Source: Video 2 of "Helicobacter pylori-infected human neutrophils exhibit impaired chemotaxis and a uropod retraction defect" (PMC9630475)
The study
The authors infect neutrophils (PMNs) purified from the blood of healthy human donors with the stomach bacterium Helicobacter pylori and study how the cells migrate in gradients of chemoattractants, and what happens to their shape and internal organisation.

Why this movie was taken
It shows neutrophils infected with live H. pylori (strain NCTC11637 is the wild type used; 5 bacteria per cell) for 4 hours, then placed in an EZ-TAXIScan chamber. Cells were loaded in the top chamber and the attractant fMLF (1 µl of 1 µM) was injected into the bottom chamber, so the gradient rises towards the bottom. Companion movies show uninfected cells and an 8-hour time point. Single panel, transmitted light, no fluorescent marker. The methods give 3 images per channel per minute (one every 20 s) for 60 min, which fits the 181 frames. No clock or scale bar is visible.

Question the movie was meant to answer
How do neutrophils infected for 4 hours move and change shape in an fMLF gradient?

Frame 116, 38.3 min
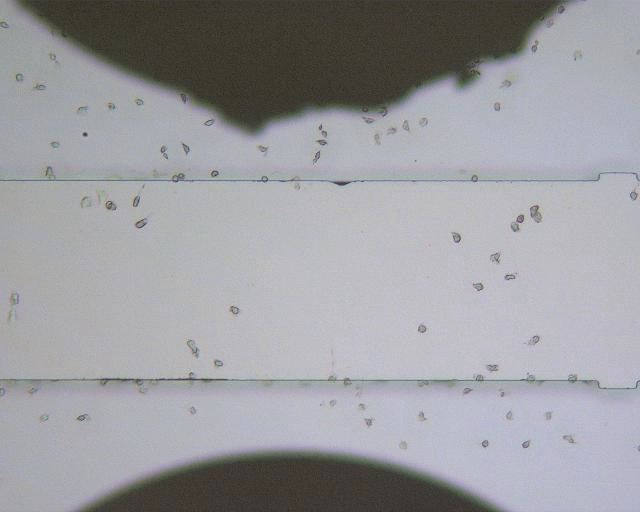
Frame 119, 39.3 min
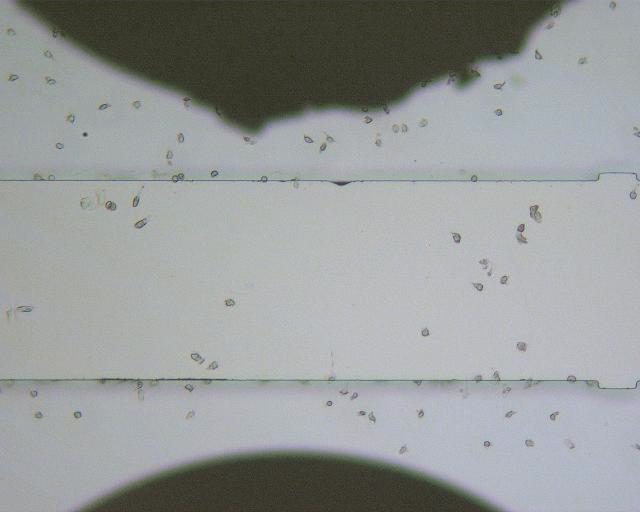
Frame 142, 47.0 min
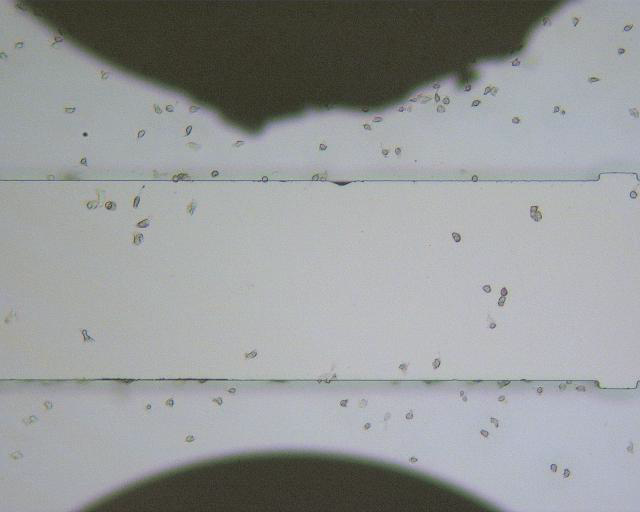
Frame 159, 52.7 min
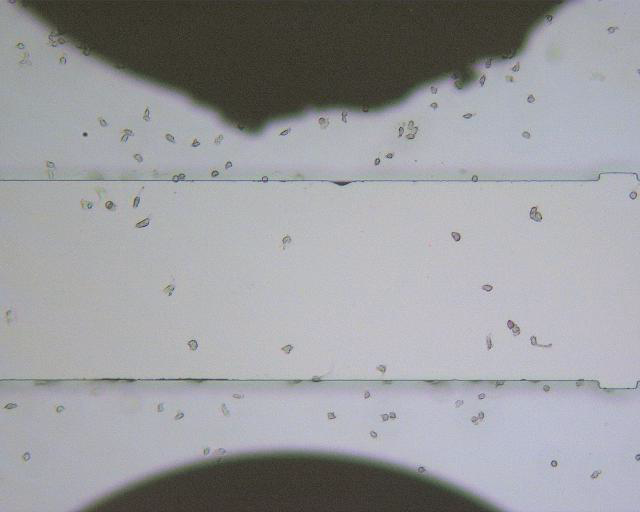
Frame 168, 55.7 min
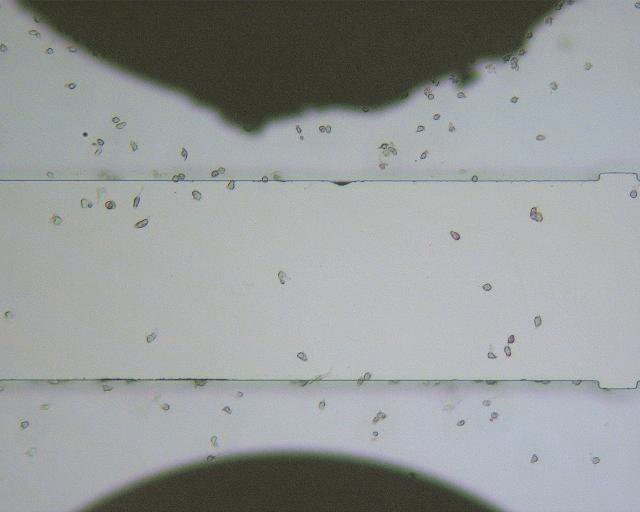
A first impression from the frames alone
A dark compact body rides behind the same paler partner for over 20 min with almost fixed order. Seen: in nearly every sampled frame from 38 to 60 min the small dark body is on the loading side and the paler, shape-changing cell ahead. They cross about half the gap, and the dark body shows little shape change. The pale cell forks and spreads. The notes call this adhesion but do not follow the order. Inference: the dark body may be towed on the partner's rear (dying neutrophil, other leukocyte or detached fragment), or may actively follow it. Towing could explain the slow pace.

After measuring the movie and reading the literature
Two neutrophils in turn tow one dark body
In one movie, a dark, roughly cell-sized body that stays almost still when alone travels with one crawling neutrophil, is left at the edge of the narrow gap, and then travels with a second neutrophil across most of the gap towards the attractant.

What is missing comes first: the movie has no label, so identity, viability, adhesion and force are untested, and everything below concerns one body in one movie.

The reader saw a dark compact body behind a paler cell for over 20 minutes. It is there. In 72 of 72 frames from 110 to 181 the paler cell lies on the fMLF side, at a median 9.4 px, and the pair crosses about 80% of the gap, not half.

The best evidence precedes the reader's window. The body sits on the loading side from the first frame and for 18 minutes does not move (SD 0.12 and 0.24 px) while neutrophils crawl around it. At frames 56-57 a neutrophil touches it, and it travels 66 px with that cell. At the edge of the gap the neutrophil leaves. The body shifts 4-5 px and turns from rounded to thin over two minutes, then stays still at frames 88-95. A second neutrophil reaches it at 97-98 and crosses first at 107-108; the body follows. So two of two travels began with contact, and the one release ended travel.

In the gap, the carrier's sideways steps precede the body's by one to two frames (0.58 and 0.50, against 0.05 and 0.13 in reverse), beyond a circular-shift null. The vertical lead does not exceed its null. Passive towing is the best reading, and active following is less likely. Towing does not explain a slow pace: the pair first kept up with other moving cells, then slowed.

What the body is remains open. In the gap it is darker than any of 859 other detections in the same frames. A red cell that survived the lysis step in Methods is my first guess. Against this, its area is near a neutrophil's, its green excess is absent on the loading side, and an earlier motile cell is as dark. An inert or dying leukocyte is almost as likely.

I found no second cell-sized tow in five other movies, by a search that could miss pale cargo. In Video 4 a still particle shifts with a cell. No link with infection or with the uropod defect can be claimed.

The source text read, Figure 1 and the supplement text do not mention this; Figures 2-10 were not opened. The nearest paper opened shows Dictyostelium carrying inert particles. What remains new is one instance with neutrophils and two carriers. The next step is to count contacts and pick-ups in control and infected cells with red-cell and viability markers.

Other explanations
1) Active follower (about 8%). For: order and lag alone would fit; small shift after release. Against: no travel for 18 min alone, nor at the edge at 88-95; no independent front seen.
2) Resting cell woken by contact (about 4%). For: resting cells in control Video 1 later move off unaided. Against: travel ended on release and resumed only with a second neutrophil.
3) Fluid or chip drift (<1%). Against: still alone; chip drift about 1 px.
4) Both bodies are parts of one cell (<1%). Against: separate before contact, with two different partners.
5) Pushed by the partner (<2%). Against: partner on the leading side in 72/72 frames.

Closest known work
PMC6364505 (opened, passages only) is the nearest: Dictyostelium amoebae pick up and move inert microparticles by unspecific adhesion, and the authors suggest leukocytes might be used likewise. Same: an amoeboid cell moving inert cargo. Left as new: one instance of human neutrophils moving a cell-like body in an fMLF gradient, with a second carrier after the first; I did not check the whole paper for hand-overs.
PMC3808352 (abstract opening in search only): filamin-A-null neutrophils with a uropod retraction defect; no cargo in what I read.
PMC10431918 (abstract opening only): CD31 and uropod detachment; no cargo in what I read.
Searches cover open titles and abstracts only, so a report elsewhere may exist.

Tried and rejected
Colour as proof of a unique cell type: rejected, an earlier motile cell is as dark, and the green excess is absent on the loading side. Towing as cause of slow pace: not supported. Vertical lag: inside its null. Dust spot as a tracking control: unusable, passing cells entered the window. Long-still bodies in controls: in the crops inspected they moved unaided, sat in clusters or were edge debris. Micrometres: not used, no scale is given.

